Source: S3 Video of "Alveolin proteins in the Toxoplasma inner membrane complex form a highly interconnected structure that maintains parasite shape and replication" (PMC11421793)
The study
The authors delete IMC6, a protein of the filament network under the parasite's inner membrane complex, and compare knockout parasites with wild-type and complemented ones for shape, motility, invasion and replication.

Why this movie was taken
It is the representative field of knockout (Δimc6) parasites in the 3D motility assay; other videos show wild-type and complemented parasites. Extracellular parasites, mechanically released from host cells, were mixed into a Matrigel-based medium in a flow chamber. The view is a single grey panel that appears to be brightfield, so no fluorescent marker is seen. The methods describe brightfield stacks of 21 slices, 1 µm apart, 40 ms per slice, with a 60x objective; whether each frame is one slice or a projection is not stated. Objects lie at different depths, so some may be out of focus. The printed clock runs from 0 to about 1 min 40 s over 120 frames (about 0.84 s apart). Scale bar 10 µm.

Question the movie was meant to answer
Do parasites without IMC6 move through a 3D matrix, and if so, what do their paths and speeds look like?

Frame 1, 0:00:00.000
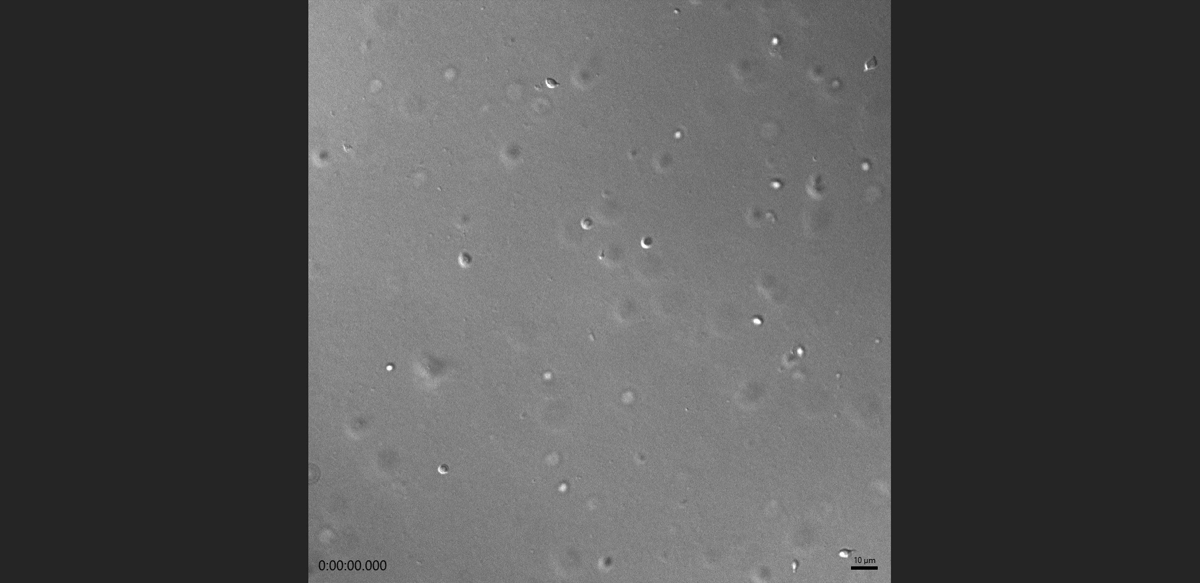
These are Δimc6 *Toxoplasma* tachyzoites, freed from host cells and suspended in a Matrigel-based matrix, where a parasite can advance only by gliding. In wild-type tachyzoites, known from other work, surface adhesins secreted at the apical end grip the surroundings, and actin filaments driven by myosin A carry them rearward. The motor is anchored in the inner membrane complex, a layer of flattened sacs backed by the alveolin filament network, with 22 spiralling microtubules beneath. That cortex holds the cell in a stiff, polarised crescent, and in 3D matrices such cells typically corkscrew along helical paths. Removing IMC6 takes one component from the network, so the movie asks whether the motor can still produce directed travel when its scaffold is altered.

At time zero the parasites are scattered singly through the gel at many depths. Several in-focus cells are round to oval, roughly 4–6 µm across, rather than slender crescents; one near the top keeps a pointed end. The rounding would fit a weakened cortex, but a crescent seen end-on, a dying cell or host debris could look similar. Some of the smallest specks are probably debris. A single frame cannot show which cells are motile.

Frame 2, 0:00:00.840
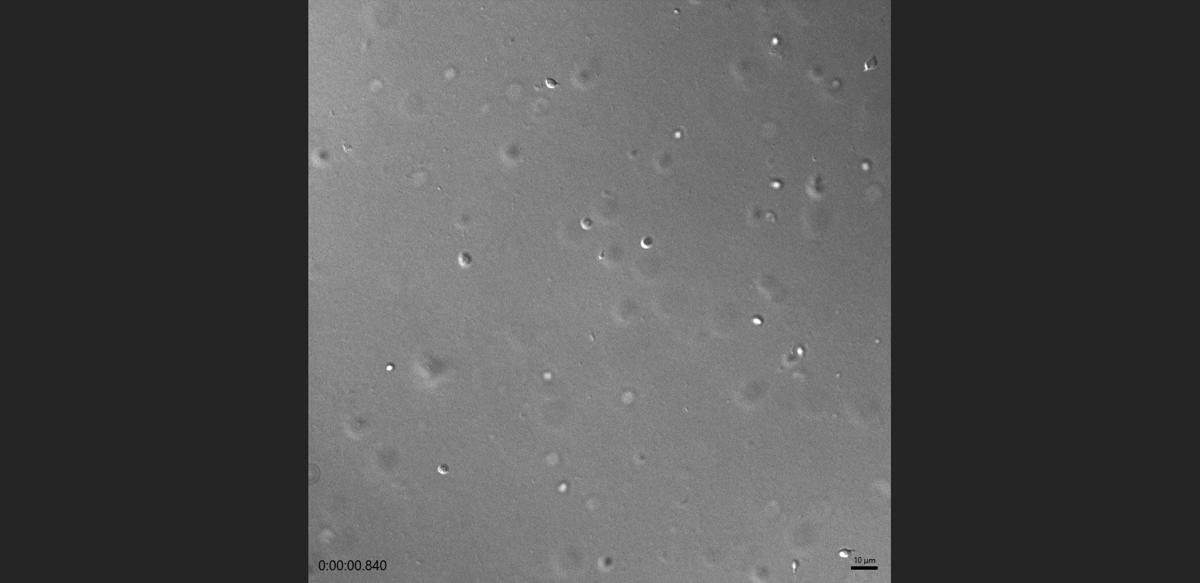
At least one knockout parasite already seems to be gliding in this first 0.84 s, although the in-focus cells rest. A defocused cell near the lower margin shifts about 0.7 µm, while the rounded cells in the central part of the field hold their positions to within 0.1 µm, with the same outlines and orientations. The gel is therefore not drifting, and a displacement by one cell alone is probably its own motion, though a single step cannot prove sustained travel.

Stillness of the others does not show that losing IMC6 stops their motor. Wild-type tachyzoites in Matrigel average about 0.6 µm/s with peaks near 2 µm/s, move in bursts with pauses, and only about half travel more than 2 µm during an assay (PMC3906025). A cell at that average speed would shift only about half a micrometre here. The resting cells could be between bouts, not yet activated to secrete adhesins, or damaged during release, and travel along the depth axis would be harder to see.

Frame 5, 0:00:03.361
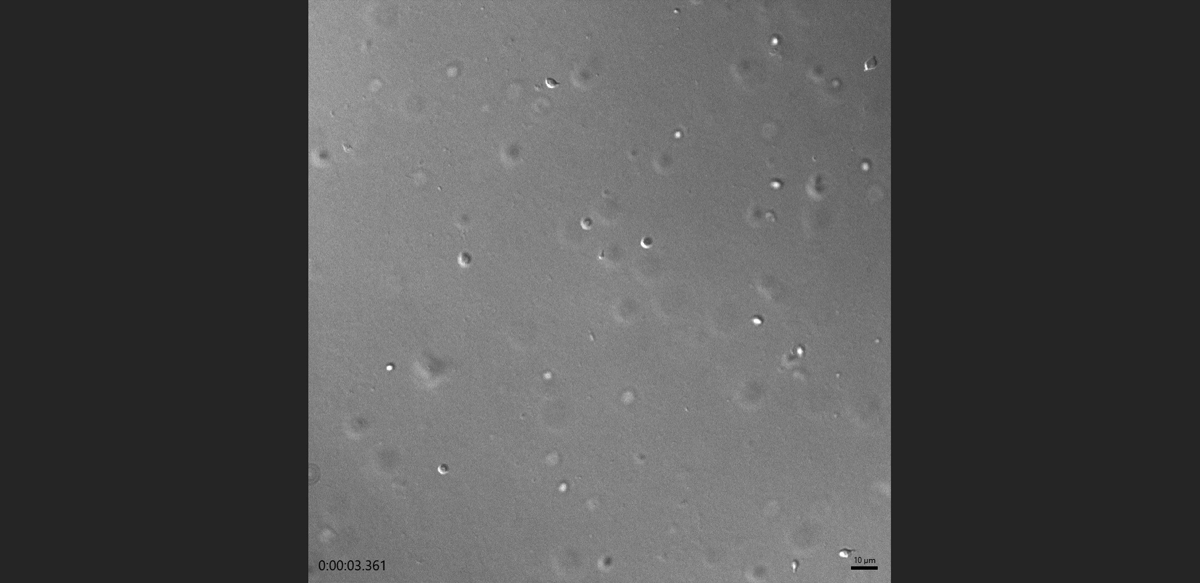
Two defocused knockout parasites are gliding over these further 2.5 s, while the in-focus ones still rest, so the motor can work without IMC6 in at least some cells. The cell near the lower margin moves another 1.3 µm, making about 2 µm since the start, and a second, blurred round cell about 35 µm from the pointed parasite begins to move, covering roughly 1 µm and speeding up. At the wild-type average of about 0.6 µm/s (PMC3906025), a cell would travel 1.5 µm in this time, so these two lie in the ordinary range.

The rounded cells in the middle of the field and the pointed one near the top hold their places. A pause between bouts, inactive or damaged cells, and movement along the depth axis all remain possible. The pointed cell also keeps its orientation, so it is not visibly twisting or flexing in place, as it might if its motor were working against a stuck attachment. A round cell spinning about its own axis would be harder to detect.

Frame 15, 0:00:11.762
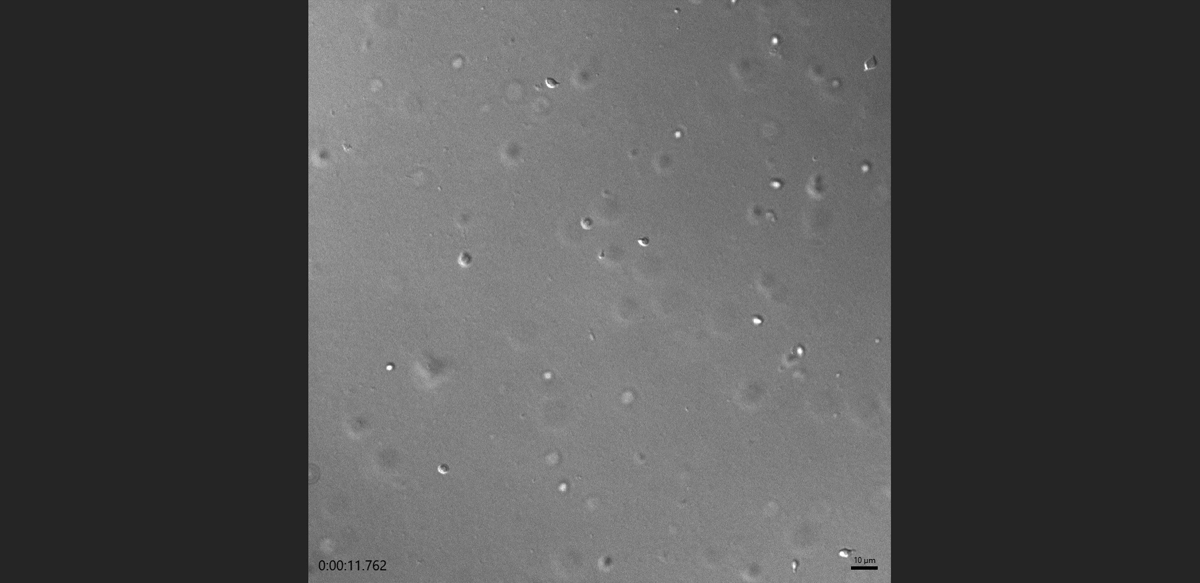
More knockout parasites join the first movers, strengthening the case that losing IMC6 has not abolished the gliding motor. The blurred, round cell about 35 µm from the pointed parasite travels about 3.5 µm while its neighbours stay put. It covers roughly half of that in the first 1.7 s, then slows to a creep of roughly 0.3 µm/s. The cell near the lower margin also continues, by about 2 µm, and another enters the field at the top edge from about 5 s. Gel drift would carry nearby cells along too. A local slip or floating debris is less easily excluded for cells out of focus.

One of the central round cells holds still at first, then from about 7 to 12 s shifts by about 1 µm and turns from a round profile to a narrower one with a point. That is probably a polarised cell rotating or tilting as its motor engages, which suggests some "round" cells were elongated cells seen end-on. Change of depth or active shape change could look similar. Most other in-focus cells remain still.

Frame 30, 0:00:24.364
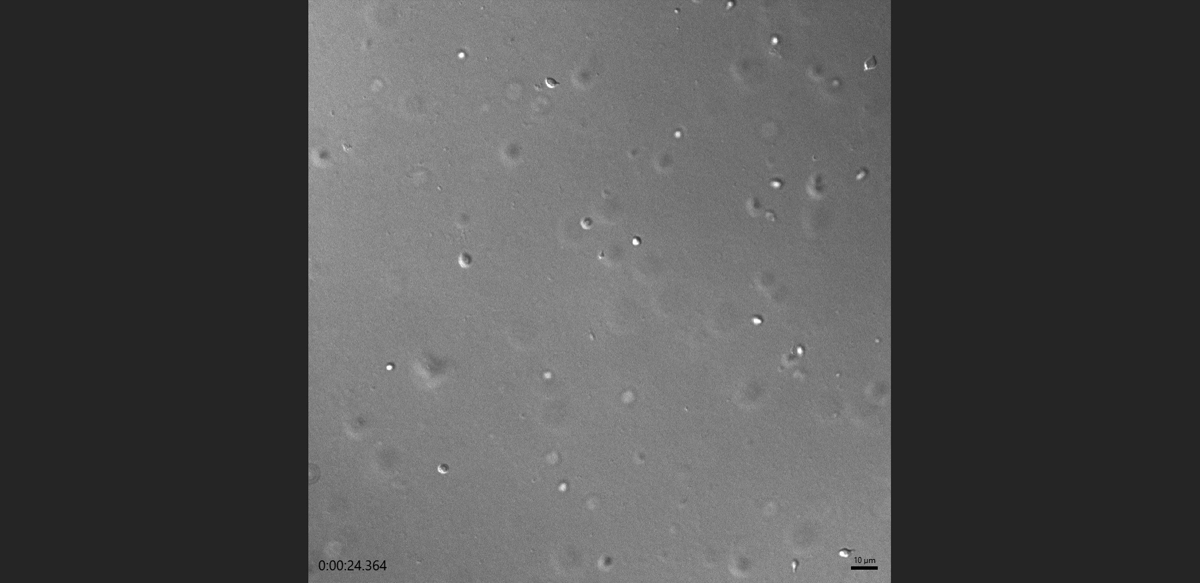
At least five or six knockout parasites now move independently through the gel, so the gliding motor plainly still works without IMC6. The quickest is the defocused cell near the lower margin, which covers about 4 µm, most of it in a surge near 0.8 µm/s at about 14–17 s. The blurred cell about 35 µm from the pointed parasite advances about 3 µm and sharpens into a compact bright body, so it is also travelling in depth, which makes it less likely to be loose debris. A defocused cell on the right creeps about 3 µm.

The central cell that had turned narrow moves about 2.5 µm, about half of it between roughly 13 and 16 s, then creeps, and becomes round again. This probably reflects an asymmetric cell rolling or tilting as it advances, though no full helical turn is visible. Near the right edge, a round cell shifts about 3 µm and shows an oblong profile from about 18 s, supporting the end-on explanation for some round cells.

Net lateral speeds are mostly 0.2–0.3 µm/s, but depth travel and pauses hide the true path speed. Most in-focus neighbours stay still, arguing against gel drift.

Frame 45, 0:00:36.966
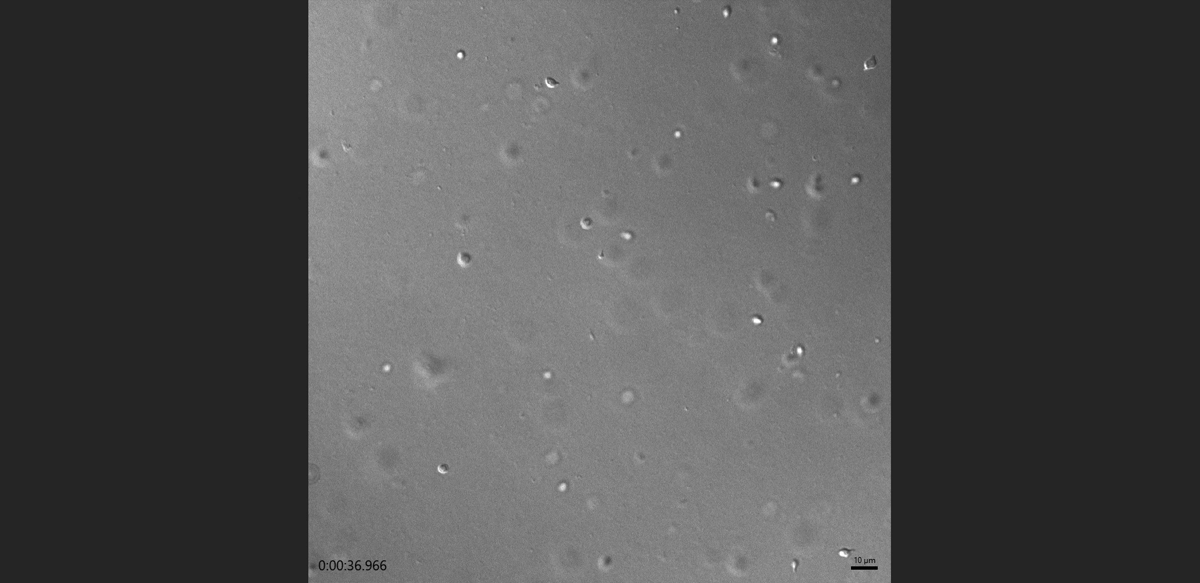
At least five knockout parasites glide during this interval, and they do so in bouts, so without IMC6 the motor still drives repeated advances. The clearest is a defocused cell on the right that travels 7–8 µm, ending beside a parasite that stays still. It covers roughly 2 µm between 27 and 28.6 s, creeps until about 33 s, then surges again at close to 1 µm/s, within the range reported for wild-type cells. The path looks nearly straight in projection. Alternating fast and slow phases could reflect a helix seen from one side, or adhesions that grip and release in turn; one cycle cannot separate these.

The central cell creeps until about 30 s, then speeds up to about 0.6 µm/s, covering nearly 4 µm in all, and turns from round to oblong along its direction of travel, as expected if a polarised cell tilts into the focal plane. The oblong cell near the right edge does the reverse, shifting about 2.6 µm mostly within 2.5 s, then slowing to a creep with a compact profile. The parasite that entered at the top edge advances about 3 µm and stops by about 37 s. The earlier low net speeds therefore average pauses with faster bouts.

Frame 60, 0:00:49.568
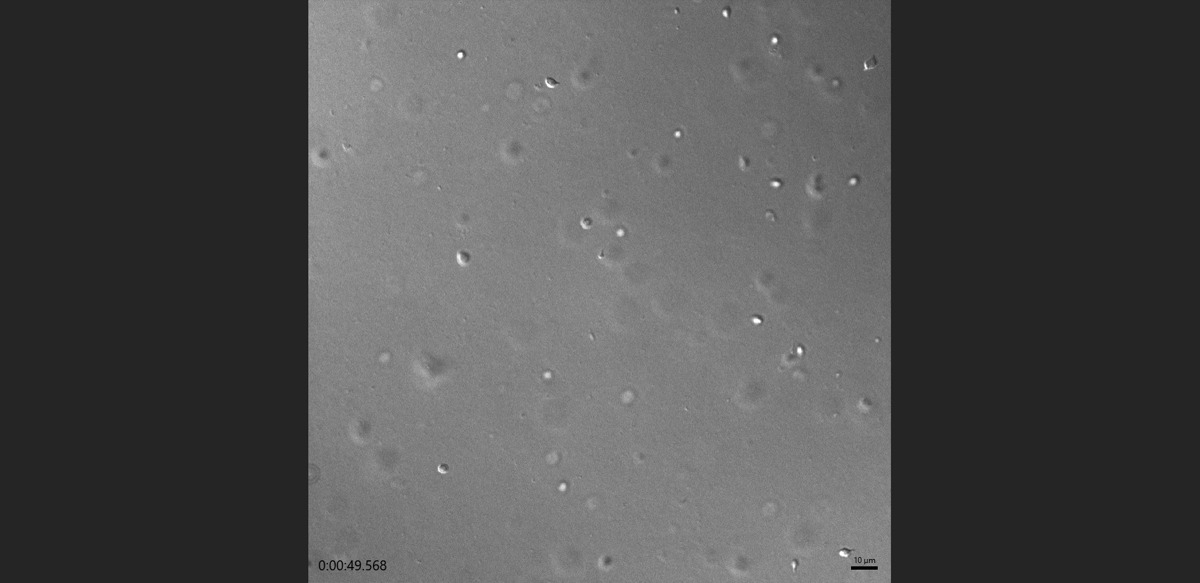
One knockout parasite on the right keeps gliding with a repeated slow–fast rhythm, so its motor sustains travel without IMC6. The cell that had reached a still neighbour creeps about 1.5 µm until 41 s, surges at slightly over 1 µm/s until 43.7 s, creeps again, then surges from 47 s. It covers 8–9 µm in all (about 0.7 µm/s net) and ends with a sharper, narrower profile. With the earlier surges, the fast phases recur every 6–8 s or so, about one squat body length per cycle. Wild-type speed also oscillates along the corkscrew path (PMC3906025), and each wild-type cell pulls itself through a ring of attachment about once per body length, taking 6.8 s on average (PMC9839348). Either could produce this rhythm; no ring or sideways loop is resolved here.

The central cell finishes its bout by about 41 s, moving 2.7 µm, then rests with a round profile. At lower left, a small cell shifts nearly 4 µm and blurs, probably leaving the focal plane, and a defocused one begins to move, by about 2.6 µm. One near the lower right edge moves roughly 2–3 µm as it comes toward focus. Most others remain still.

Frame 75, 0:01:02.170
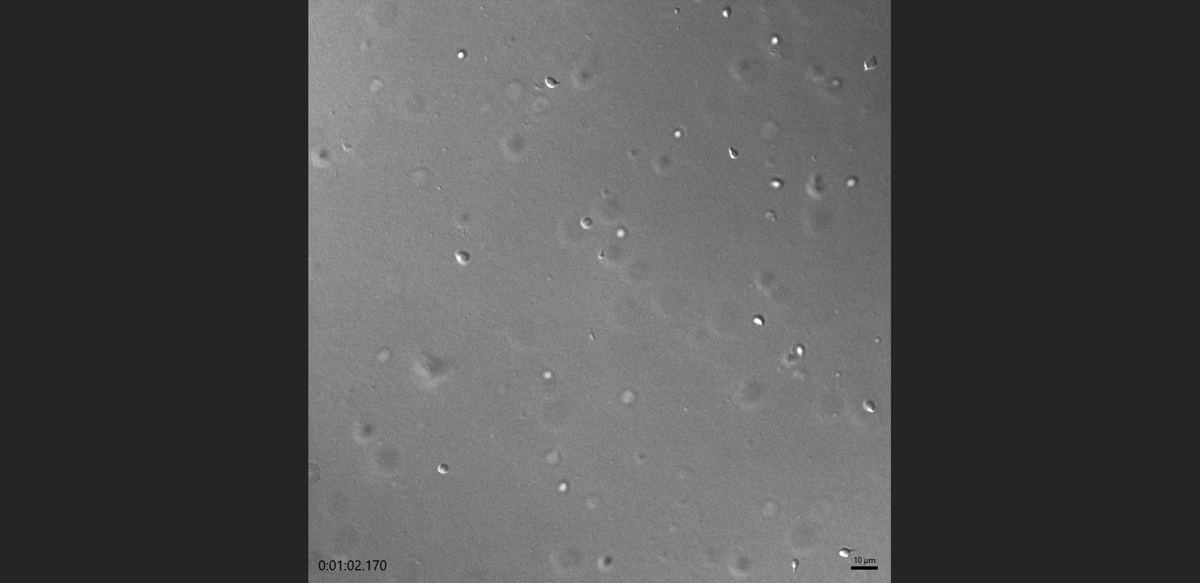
The leading glider on the right keeps going but slows, so without IMC6 a parasite can hold its course while its speed changes. It advances about 5 µm (roughly 0.4 µm/s net, down from 0.7), moving fastest, at about 0.7 µm/s, between 52 and 55.5 s. A weaker rise near 59–60 s suggests that the slow–fast cycle continues at about 5 s spacing while each step gets smaller. Its profile turns from narrow to rounded by about 54 s, then to a teardrop by 60.5 s, with the tapered end leading. That suggests a polarised cell travelling apical end first as it rolls or pitches into the focal plane. The taper could instead be the front of the cell narrowing where it grips the gel, and no full helical turn is seen.

The lower right-edge parasite creeps about 2 µm, mostly after 58 s, and sharpens, so it is probably also moving in depth. A defocused cell below the pointed parasite, still until now, begins to creep toward it. The central cell that moved earlier stays at rest, as do most in-focus neighbours, so motility remains intermittent and unevenly shared.

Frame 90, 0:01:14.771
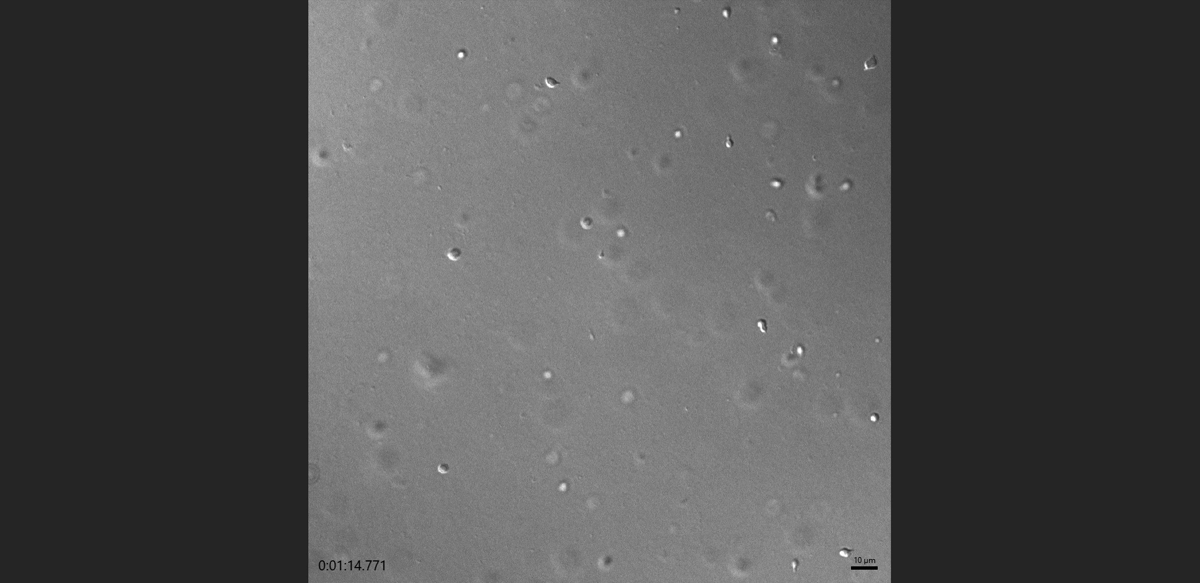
More knockout parasites glide here than in any earlier interval, at least seven, heading in different directions, so gel flow cannot be carrying them all. A rounded cell left of centre creeps until about 69 s, then covers roughly 2 µm by 71 s (about 1 µm/s) before creeping again. It becomes more oval as it starts, probably by tilting. A defocused cell at lower left moves about 4 µm, mostly between 64 and 69 s, then stops. Another defocused parasite travels about 7 µm toward the pointed one. The right-edge cell that had nearly stopped moves another 2.4 µm around 69 s, and the lower right-edge cell advances about 4 µm.

The early leader on the right covers 3.5–4 µm, surging near 69 s, then almost halts by 75 s with a small front lobe joined to a round body by a narrow waist. A previously still cell near a resting pair also starts: from about 66 s it pushes out a thin tip, which swells into a front lobe ahead of a waist that stays almost fixed in the gel. Wild-type cells pull themselves through such stationary constrictions, which parasites lacking myosin A or MIC2 were not seen to form (PMC9839348). Without IMC6, cells therefore probably still assemble this grip.

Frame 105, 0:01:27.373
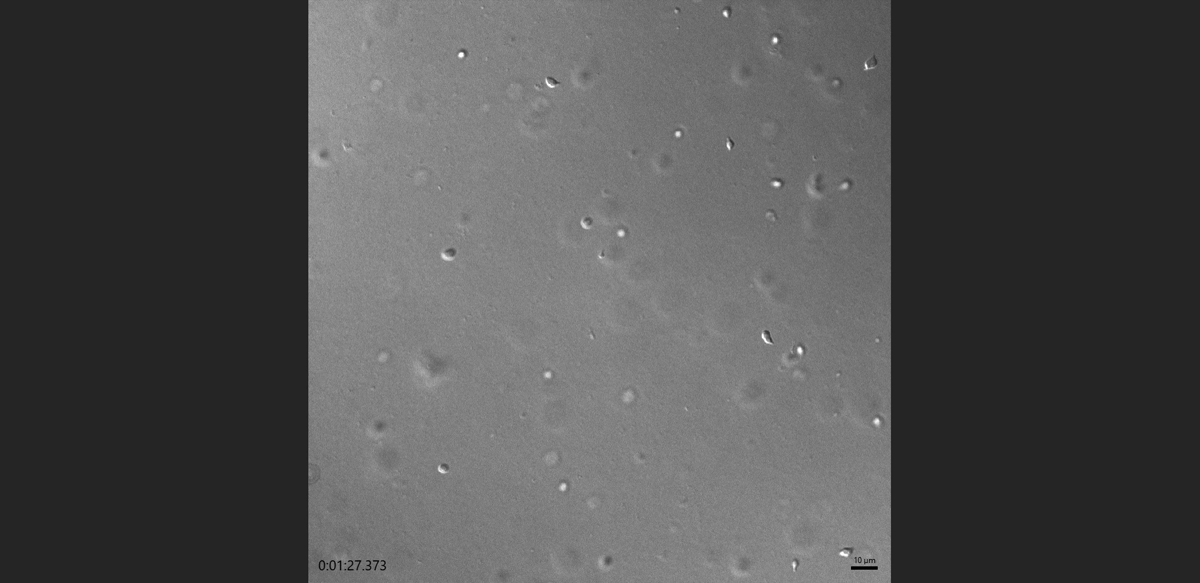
One knockout parasite completes a passage through a fixed constriction, as expected if it grips the gel in a ring and pulls itself through. The cell near the resting pair advances 4–4.7 µm, fastest at roughly 0.8 µm/s between 77 and 79 s, just as its shrinking rear lobe slips past the waist. Wild-type cells likewise speed up once the constriction is past mid-body (PMC9839348). It then creeps at 0.2–0.3 µm/s while a new thin tip extends from its leading end, so the taper marks the front, probably apical, and a second cycle may be starting. Tilting could add to the shape change, and squeezing through a gel pore cannot be excluded.

The early leader on the right has all but stopped: it shifts only about 0.5 µm and changes from a waisted to a spindle-shaped profile, so knockout cells can still present elongated outlines. Its last push stalled with the waist still near the front, perhaps because that attachment failed.

The cell left of centre covers about 2 µm, half of it in the first 2.5 s. The defocused cell below the pointed parasite moves only 2–3 µm and fades, probably partly because it is changing depth. The lower right-edge cell slows to about 2 µm. Most others stay still.

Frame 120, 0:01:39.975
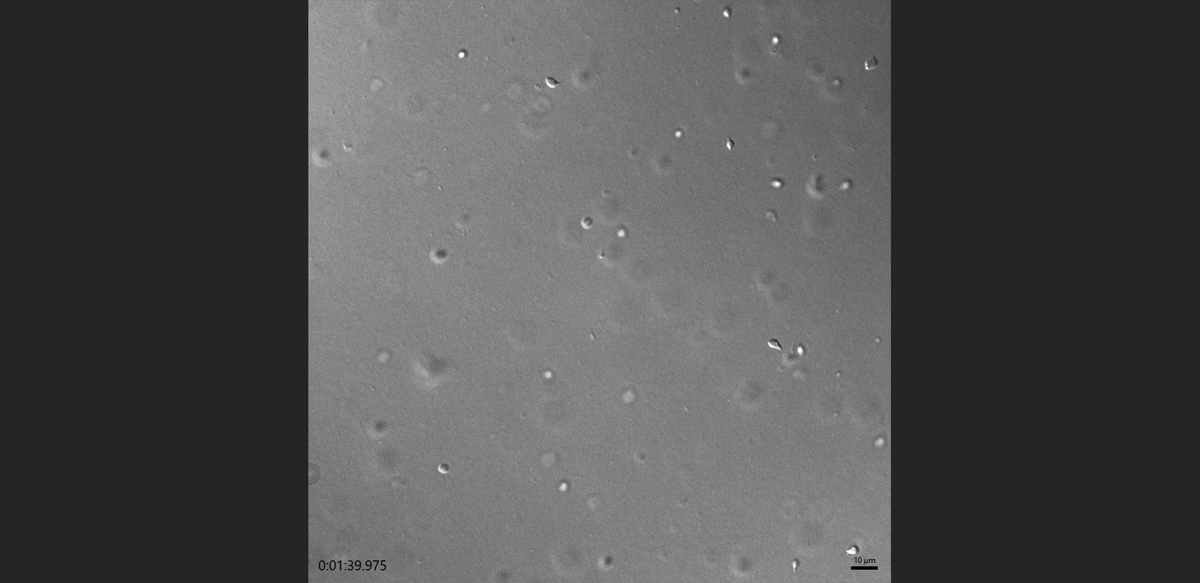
At least four knockout parasites still glide as the movie ends. The parasite at the right edge travels about 7–8 µm, mostly between 89 and 94 s at roughly 1 µm/s, then creeps at about 0.3 µm/s as its profile softens, probably because it is also changing depth.

The teardrop-shaped cell advances 3–4 µm toward a resting pair, with a rise to about 0.5 µm/s near 91 s as its body follows its tip, then slows to about 0.25 µm/s after 94 s while a thin tip again extends ahead of it. Tip extension followed by body advance fits another round of grip and pull, apical end first, though the second waist is less distinct. The parasite left of centre moves about 3.6 µm away from the centre, and rounds and blurs, so it is probably leaving the focal plane. A parasite near the scale bar, still until about 85 s, turns and shifts 2–3 µm. The early leader stays stopped.

Without IMC6, then, the motor drives travel in uneven bouts that reach about 1 µm/s, while many cells never visibly move. No full helical turn is resolved, and judging any deficit in speed or path shape needs 3D tracking beside wild-type and complemented parasites.

